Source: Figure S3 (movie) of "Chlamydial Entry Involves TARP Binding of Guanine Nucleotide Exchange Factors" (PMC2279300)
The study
The authors examine how Chlamydia trachomatis, an obligate intracellular bacterium, enters non-phagocytic cells, and which host signalling molecules take part. The infectious particles are called elementary bodies (EBs).

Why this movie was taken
It is the drug-treated part of a live-imaging test of the lipid PI(3,4,5)P3 during bacterial entry. Cos-7 cells express BTK-PH-GFP (green), the pleckstrin homology domain of Bruton's tyrosine kinase fused to GFP, a probe that binds PI(3,4,5)P3. The cells were treated with 100 nM wortmannin, an inhibitor of PI 3-kinase, the enzyme that makes this lipid. Serovar L2 EBs labelled with the dye CMTPX (red) were used to infect them. Single panel, red-green composite. The printed clock runs from 0 to about 603 s over 60 frames, about 10 s per frame on average; the caption gives 5 s intervals. No scale bar is given.

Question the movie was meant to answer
In wortmannin-treated cells exposed to EBs, where is the green probe, and does its distribution change over time at sites where EBs attach?

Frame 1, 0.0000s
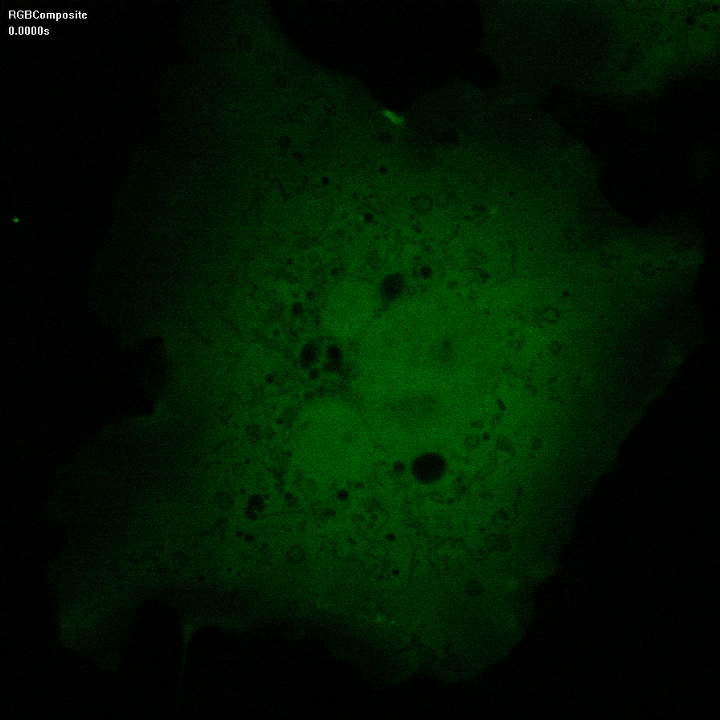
Chlamydia EBs trigger their own uptake into cells that do not normally engulf particles, signalling through the host plasma membrane and actin. One candidate signal is PI(3,4,5)P3, which class I PI 3-kinases make from PI(4,5)P2 in the inner leaflet. BTK-PH-GFP binds this lipid, so local synthesis should draw the probe from the cytosol to the membrane beneath an EB. Here wortmannin blocks the kinase, testing whether such recruitment depends on its activity. The untreated companion movie shows what a response looks like: small, very bright probe spots, mostly at EBs, usually lasting only about 20–30 s.

At the start, the spread Cos-7 cell holds nearly all its probe in soluble form. BTK-PH-GFP fills the cytoplasm and the large central nucleus, where darker patches are probably nucleoli; two smooth areas beside it may be nuclear lobes or extra nuclei. The probe is excluded from threadlike and ring-shaped organelles, likely mitochondria, and from round vacuoles. The untreated cell has no comparable large vacuoles. Wortmannin also inhibits Vps34, which makes the substrate of PIKfyve, and losing PIKfyve activity enlarges late endosomes [PMC8816382], so a drug effect is plausible, though one cell each way cannot settle it.

The cell margin lacks a continuous probe-rich rim. The untreated cell lacks one before EBs arrive too, so this is the resting state rather than a sign of the drug. One short bright patch at the upper margin, a few faint spots along the lower one and a tiny spot pressed against a vacuole above the nucleus are exceptions, possibly folded membrane or residual binding. No CMTPX-labelled EB is evident yet, so this frame serves as the baseline before visible attachment.

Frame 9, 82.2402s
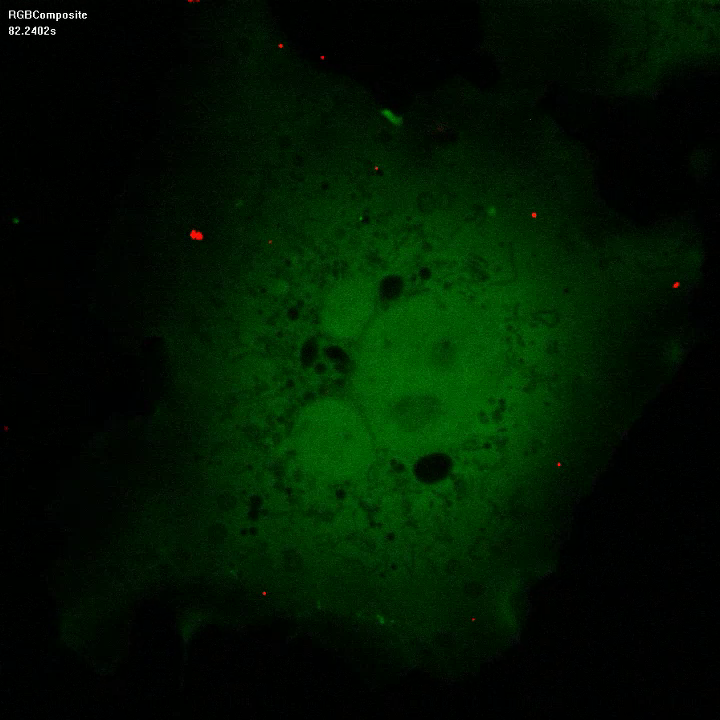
The EBs now reach the cell by settling out of the medium, but the host shows no visible PI(3,4,5)P3 response. The first CMTPX-labelled particles appear at about 40–50 s and rise to roughly ten by 82 s, including a cluster, probably of several EBs, over the thin left side of the cell. A few, such as those over the right side, hold their positions between successive frames, which suggests attachment; the cluster has only just appeared and could still be loose.

BTK-PH-GFP stays soluble in cytoplasm and nucleus, with no bright spot at any EB. This fits blocked PI 3-kinase, though contacts are only seconds to tens of seconds old, so a slower response is not excluded. The patches at the cell margins were there before the EBs and have no EB on them. Isolated probe-bright bodies also flash into view, at the upper margin at 32 s and over the upper left at 11, 52 and 62 s. Each is in a different place from one frame to the next and none carries an EB, so they are probably drifting probe-filled fragments or brief membrane ruffles rather than bacterial recruitment.

The periphery dims while the nuclear outlines sharpen, probably a focus shift upward rather than probe leaving the edge.

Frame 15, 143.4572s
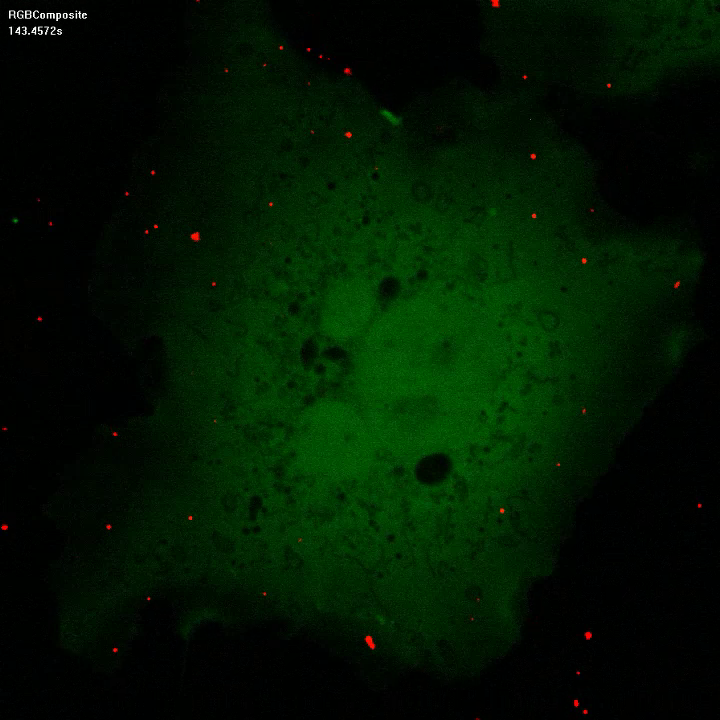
EBs keep settling and sticking, rising from about ten to roughly forty, yet the host still shows no localized PI(3,4,5)P3 response. The cluster over the thin left side has held its place for about a minute, as have single EBs over the right side, so the cluster now looks attached rather than loose. EBs also stay put on bare substrate, however, so immobility alone does not prove receptor binding. The clump that reached the lower margin by about 113 s has since turned, suggesting a looser hold.

BTK-PH-GFP forms no patch or ring at these long-held contacts, which strengthens the case that wortmannin is preventing local lipid synthesis, though a later response remains possible. The test is best in the thin periphery, where EBs and membrane share the focal plane; EBs above the thick nuclear region may be missed. The periphery is clearer and the nuclear borders fainter, supporting a focus shift rather than probe redistribution.

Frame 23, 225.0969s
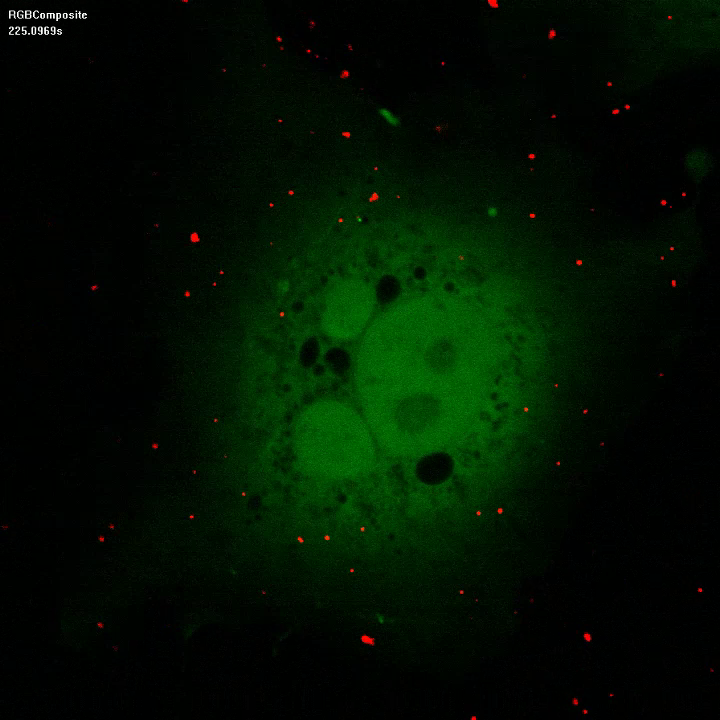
The cell keeps its BTK-PH-GFP soluble as more EBs arrive, including a clump that lands above the nucleus at about 215 s, still with no sign of localized PI(3,4,5)P3 synthesis. The cluster over the thin left side has now held for over two minutes, and the EB below and right of the nucleus for at least 80 s, without gaining a bright spot. In the untreated companion cell, such spots appear anywhere from at once to a few minutes after an EB comes into view and last only about 20–30 s. The missing response here is consistent with PI 3-kinase blockade, but later ones are not excluded.

The apparent withdrawal of probe from the periphery is mostly a rise in focal plane: it happens between 215 and 225 s, while the neighbouring cell dims too and the nuclear borders and nucleoli sharpen. The smaller smooth bodies now resemble separate nuclei or lobes. EBs near the nucleus can be judged better here, and those in focus also lack probe; those over the dimmed edge cannot.

The upper-margin patch stays bright in this plane, favouring a raised membrane fold. Of the small probe-rich spots above the nucleus, the one against a vacuole now has a faint EB beside it, but the spot has been there since the first frame and is separate from that EB, so it is not evidence of bacterial recruitment.

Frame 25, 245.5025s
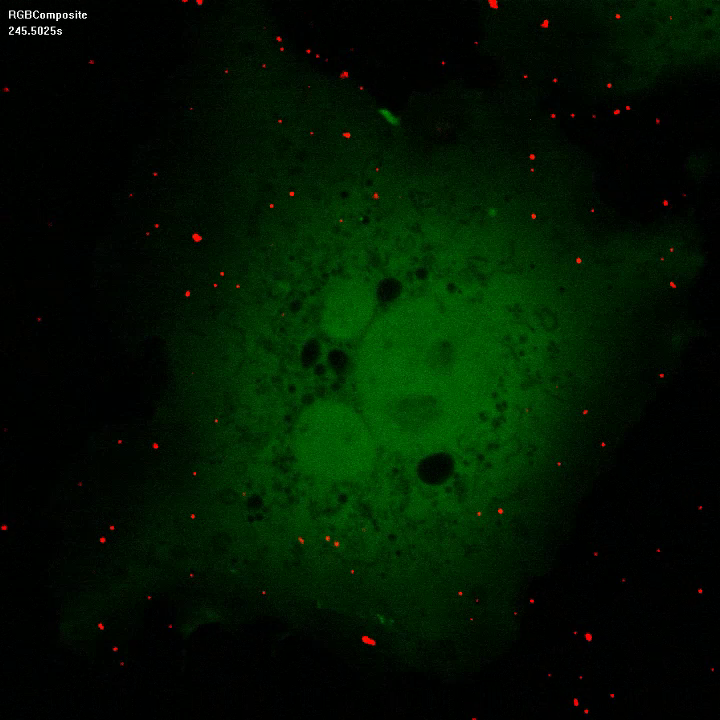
The cell still keeps BTK-PH-GFP soluble, with no sign of PI(3,4,5)P3 building up under the EBs. Between 236 and 245 s its thin periphery and threadlike organelles come back into view while the nuclear borders and nucleoli soften. A return this quick, shared by the neighbouring cell, confirms that the earlier dimming was focus, now shifted lower, and not probe moving.

The same shift sorts the EBs by height. Those beside the nucleus fade and the clump above it shrinks, as expected if they sit on the raised upper surface; their loss is not evidence of uptake. Many EBs on the thin margin and bare substrate reappear, so the higher count is mostly not new arrivals. One EB below the nucleus, seen by 236 s before the shift, probably is.

The refocused margin shows no probe ring at the long-held left cluster or other EBs. The rounded probe-rich spot above the nucleus dims, so it lies high, perhaps as a small bleb.

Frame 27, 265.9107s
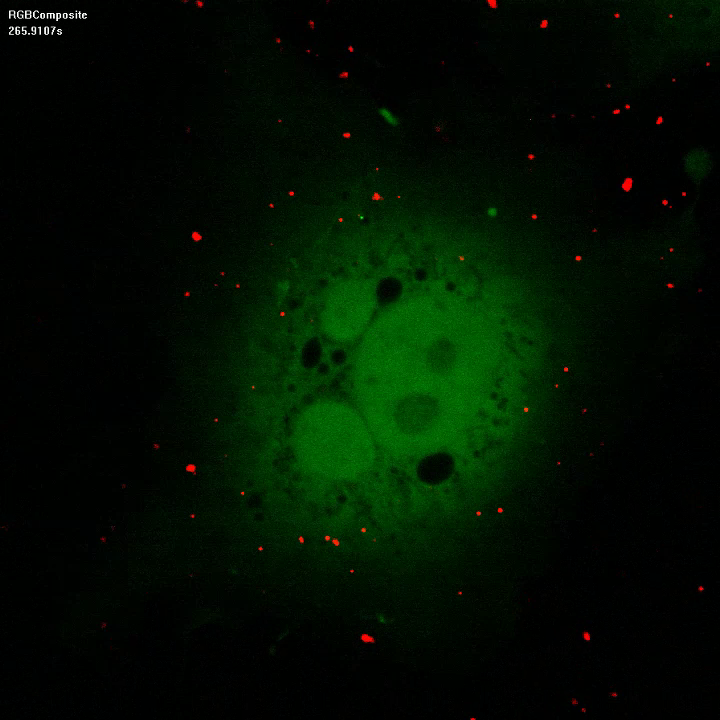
The cell again shows no PI(3,4,5)P3 response, and the EBs that faded beside the nucleus are back. They strengthen to its right as its borders and nucleoli sharpen and the thin margin dims, so focus has risen again. Their return supports the view that they sit high on the cell and had not been taken up, and the margin has not lost probe.

In this plane, the EBs around the nucleus are the fair test. None gains a BTK-PH-GFP spot; the orange tint of some is expected where CMTPX overlaps soluble probe, so it is not recruitment. The left cluster has held for about three minutes, but its surrounding membrane is now too dim to judge.

EB clumps are still settling: one over the lower-left part of the cell by 256 s, which then shifts slightly, and a larger one by 266 s on the bare gap beyond the upper-right margin, where it cannot test the host membrane. The round probe-filled bodies above the nucleus and beyond the right margin brighten with the higher focus and carry no EB, probably blebs.

The vacuoles are remodelling. The lobed one left of the nucleus loses about two-thirds of its visible area between 246 and 266 s and becomes a small sphere, while its neighbour does not shrink, so focus alone does not explain it. Fission or emptying is possible.

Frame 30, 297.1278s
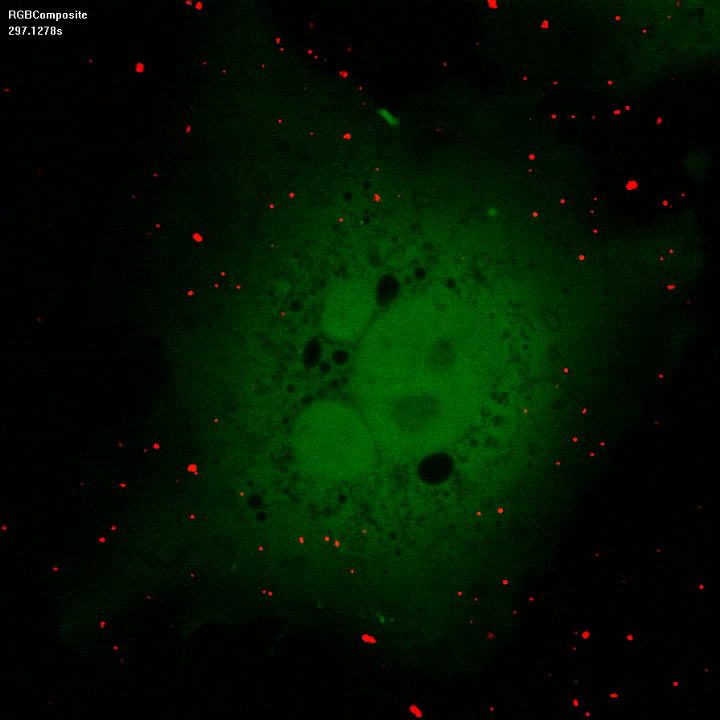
The cell still shows no clear PI(3,4,5)P3 beneath its EBs, and the thin margin can be judged again. The left cluster has now stayed put for over three and a half minutes, and BTK-PH-GFP remains smooth around it. This extends the negative result at a long-lived contact, as expected if PI 3-kinase is blocked. It does not show whether EBs are entering, because the probe reports lipid, not uptake.

One EB beside the lower-left vacuoles is the nearest thing to an exception: the probe there is about twice as bright as its surroundings at 286–297 s. This is far weaker than the spots in the untreated cell, and the probe-free vacuole beside it exaggerates the contrast, so residual lipid synthesis is possible but not shown.

Focus has drifted down since 266 s: the margin and threadlike organelles return while EBs beside the nucleus and the round body beyond the right margin fade. Most of the extra EBs are therefore newly in focus. Likely true arrivals are one on the thin right side and a clump below the cell by 297 s. Another clump, off the upper-left margin at 286 s, lies somewhere else at 297 s, so it is probably still drifting. The right-side EB holds for about 10 s without recruiting probe, too brief to exclude a later response.

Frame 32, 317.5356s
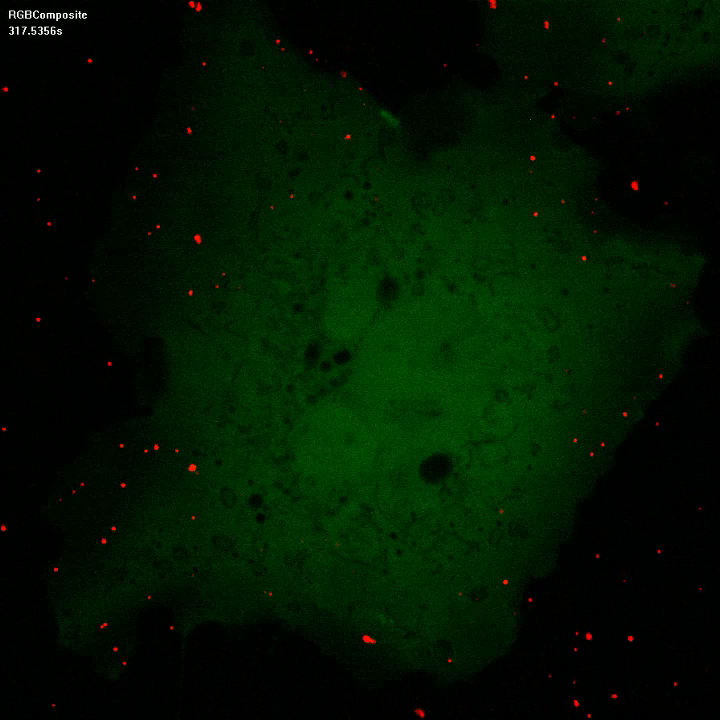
The cell still shows no detectable PI(3,4,5)P3 build-up where EBs sit, now in the lowest plane so far. BTK-PH-GFP fills the whole thin margin evenly, with neither a continuous rim nor bright spots at the in-focus EBs. The left cluster has held for almost four minutes without recruiting probe, as expected with PI 3-kinase inhibited, and the clump over the lower-left part of the cell for about a minute. An EB newly visible by 317 s near the right edge is too recent to judge.

Focus dropped mainly after 307 s: the nuclear borders and nucleoli fade, while the margin and thread- and ring-shaped organelles emerge, probably mitochondria near the cell base. EBs beside and below the nucleus fade with the upper cell, so their loss is not evidence of uptake. The slight probe excess at the EB beside the lower-left vacuoles fades with that EB, so it lay higher in the cell. The upper-margin patch and lower-margin spots also dim, consistent with raised membrane folds.

The clump drifting off the upper-left margin is out of view by 307 s, before the main focus drop.

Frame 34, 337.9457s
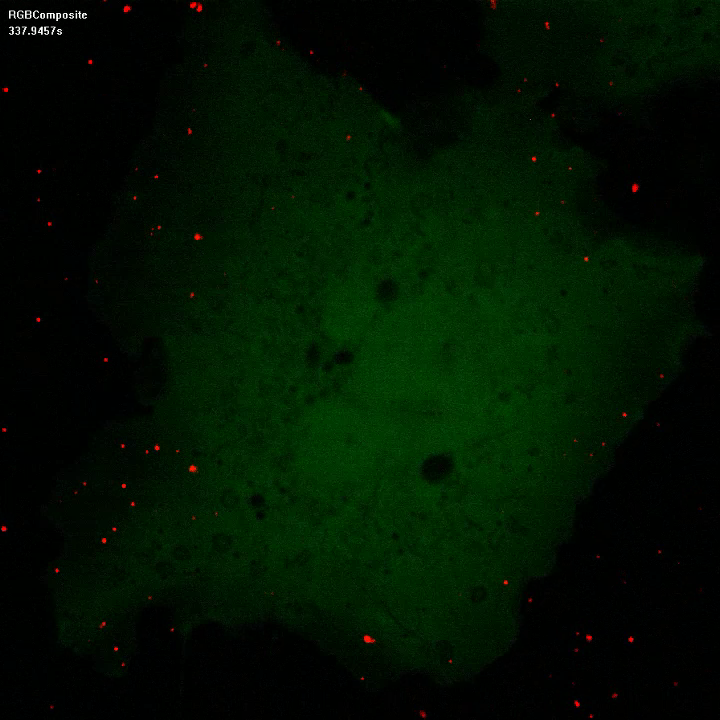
The cell still shows no sign of PI(3,4,5)P3 made under its EBs, and its BTK-PH-GFP remains diffuse. Two bright EB clumps hold on the thin left side without a probe ring or patch. The upper one becomes more compact by 327 s, so it may have turned, lost an EB or partly left focus; this is not evidence of uptake. A new EB on the lower-left lamella appears by 327 s and stays for at least 10 s, again without recruitment, though that is too brief to exclude a later response.

Probe signal falls across this cell and its neighbour, while the threadlike organelles and the EB below the nucleus fade. Focus has probably sunk further toward the coverslip, with bleaching a possible contributor, so this is not probe leaving the membrane. The largest vacuoles stay dark, probably because they span more of the cell's depth.

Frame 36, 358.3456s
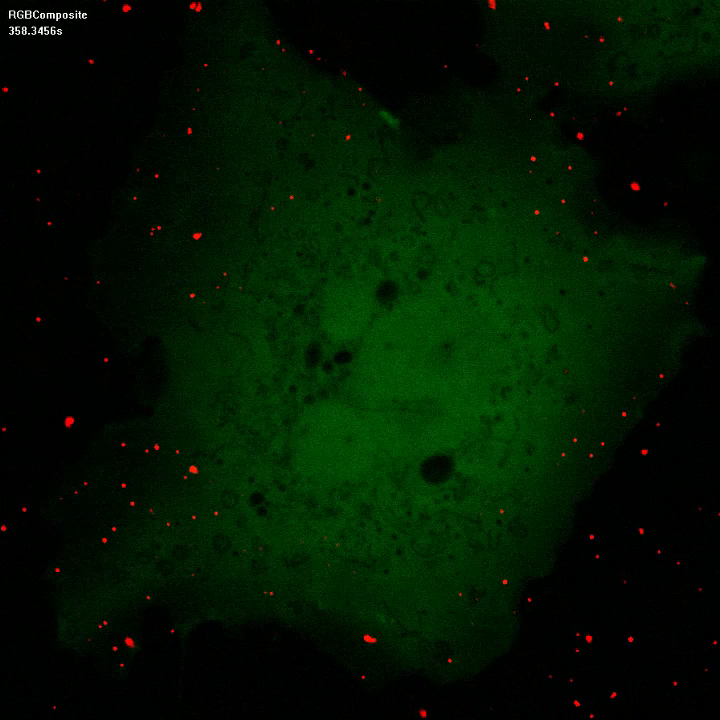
The cell still makes no visible PI(3,4,5)P3 under its EBs: BTK-PH-GFP stays diffuse, and the two long-held clumps over the thin left side have no bright probe spot. The upper one has now stayed for about four and a half minutes and the lower one for more than a minute and a half, consistent with sustained PI 3-kinase inhibition.

Probe signal recovers in this cell and its neighbour, mostly after 347 s, as the nuclear borders, threadlike organelles and EB below the nucleus sharpen. Focus has therefore risen again, and bleaching cannot have been the main cause of the earlier dimming. That EB had not been lost, and many other EBs now visible are simply back in focus. The upper-margin patch brightens too, still without an EB.

New EB clumps do arrive by 347 s, one off the cell beyond the left margin and one at the lower-left margin. Both lie in a different place by 358 s, the off-cell one having moved farther, so neither looks firmly attached.

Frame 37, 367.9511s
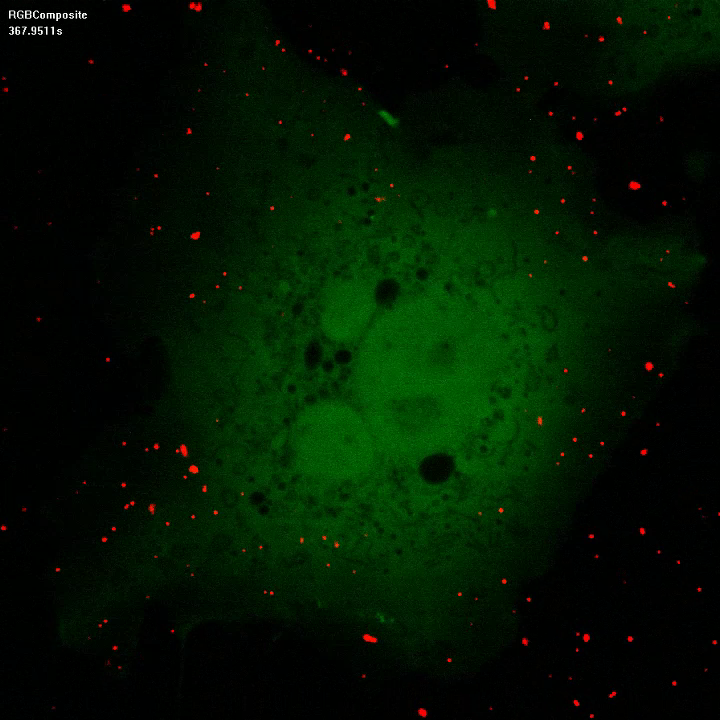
The cell still shows no PI(3,4,5)P3 response, and this higher plane brings the EBs around the nucleus back into the test. The nuclear borders and nucleoli sharpen while the thin margin dims, so focus has risen further and the probe has not left the edge. Many EBs right of and below the nucleus emerge with the upper cell at places they held before, so they are refocused. The large clump right of the nucleus is different: it was absent when a similar plane was in view at about 297 s, so it landed on the thick part of the cell since then. None has a BTK-PH-GFP spot; their orange tint fits overlap with soluble probe.

The upper-left clump has now held for over four and a half minutes without recruitment, though its dim surroundings make this a weaker test.

The clumps at the lower-left margin and beyond the left margin have largely gone while small EBs near them persist, supporting loose contact. New clumps appear at the right margin and above the lower-left clump, too recent to judge. The probe-rich margin patches brighten with focus and still carry no EB.

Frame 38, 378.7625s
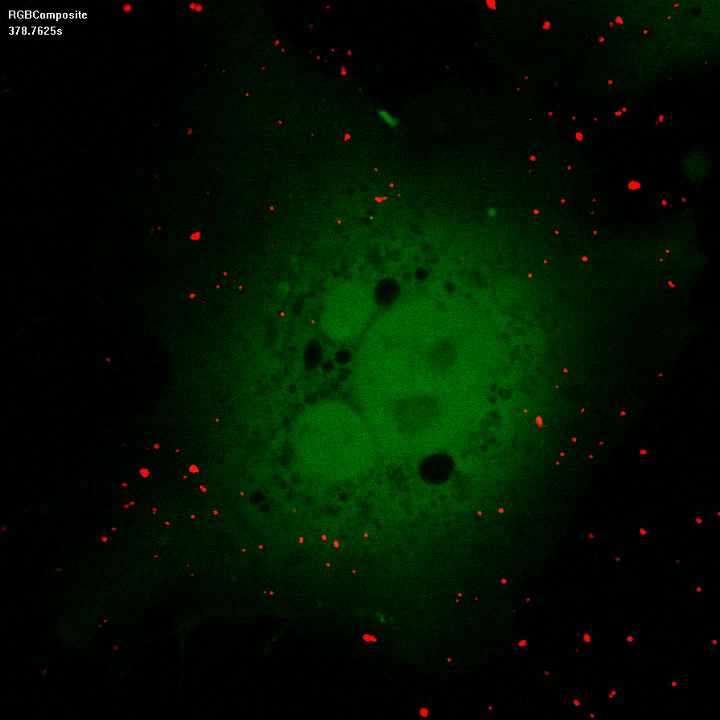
The cell still shows no PI(3,4,5)P3 response, and the highest plane in several frames gives the EBs around its thick centre their clearest view. The nuclear borders and nucleoli sharpen, the threadlike organelles fade and the thin margin almost vanishes, in the neighbouring cell too, so focus has risen again and the probe has not left the edge.

The EB clump right of the nucleus and the one above it strengthen, as expected on the raised upper surface, yet neither gains a BTK-PH-GFP ring or patch. Two EBs appear beside the upper-left nuclear body; they could be refocused or newly landed, and also lack probe. The long-held upper-left clump has stayed almost five minutes, but the membrane around it is too dim to test.

The clump at the right margin has gone, so it probably never attached firmly. The one above the lower-left clump is also gone, while a similar clump now lies to its left, either the same one drifting or a new arrival.

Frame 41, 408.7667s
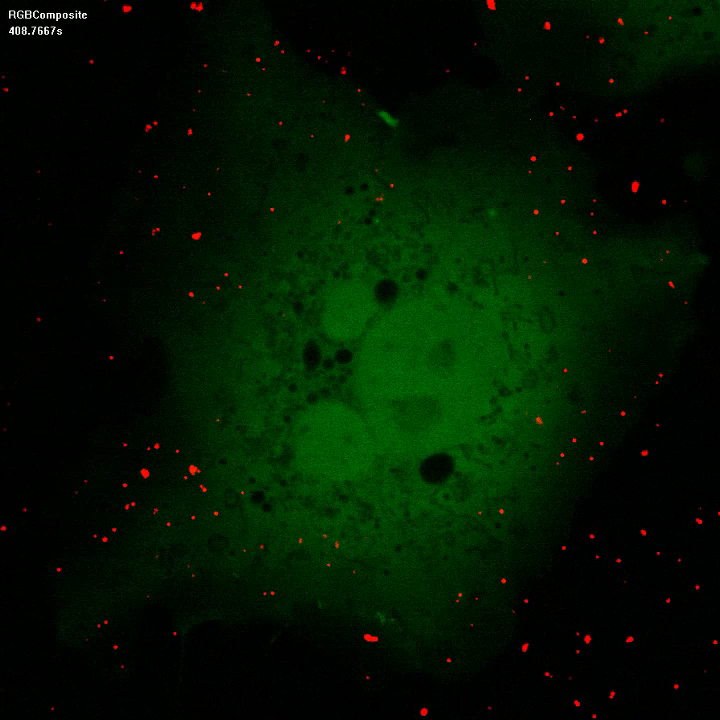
The cell still makes no detectable PI(3,4,5)P3 beneath its EBs, and the thin margin can be tested again. The long-held upper-left clump has now stayed for nearly five and a half minutes, and BTK-PH-GFP remains smooth around it. A response in the usual time is increasingly unlikely, as expected with PI 3-kinase blocked, although one cluster in the untreated cell recruited probe strongly more than four minutes after it came into view, so late ones do happen.

Focus has dropped, mainly after 388 s: the margin and threadlike organelles return while the nuclear borders and nucleoli soften. EBs right of, above and below the nucleus fade without first gaining probe, so this is not evidence of uptake, and many small EBs reappearing at the periphery are probably refocused.

The clump left of the lower-left group has held its place over the lamella for about 30 s, so it now looks settled. Another clump, beyond the lower-right margin at 399 s, is gone by 408 s, so it probably never attached. A new one at the upper left is too recent to judge.

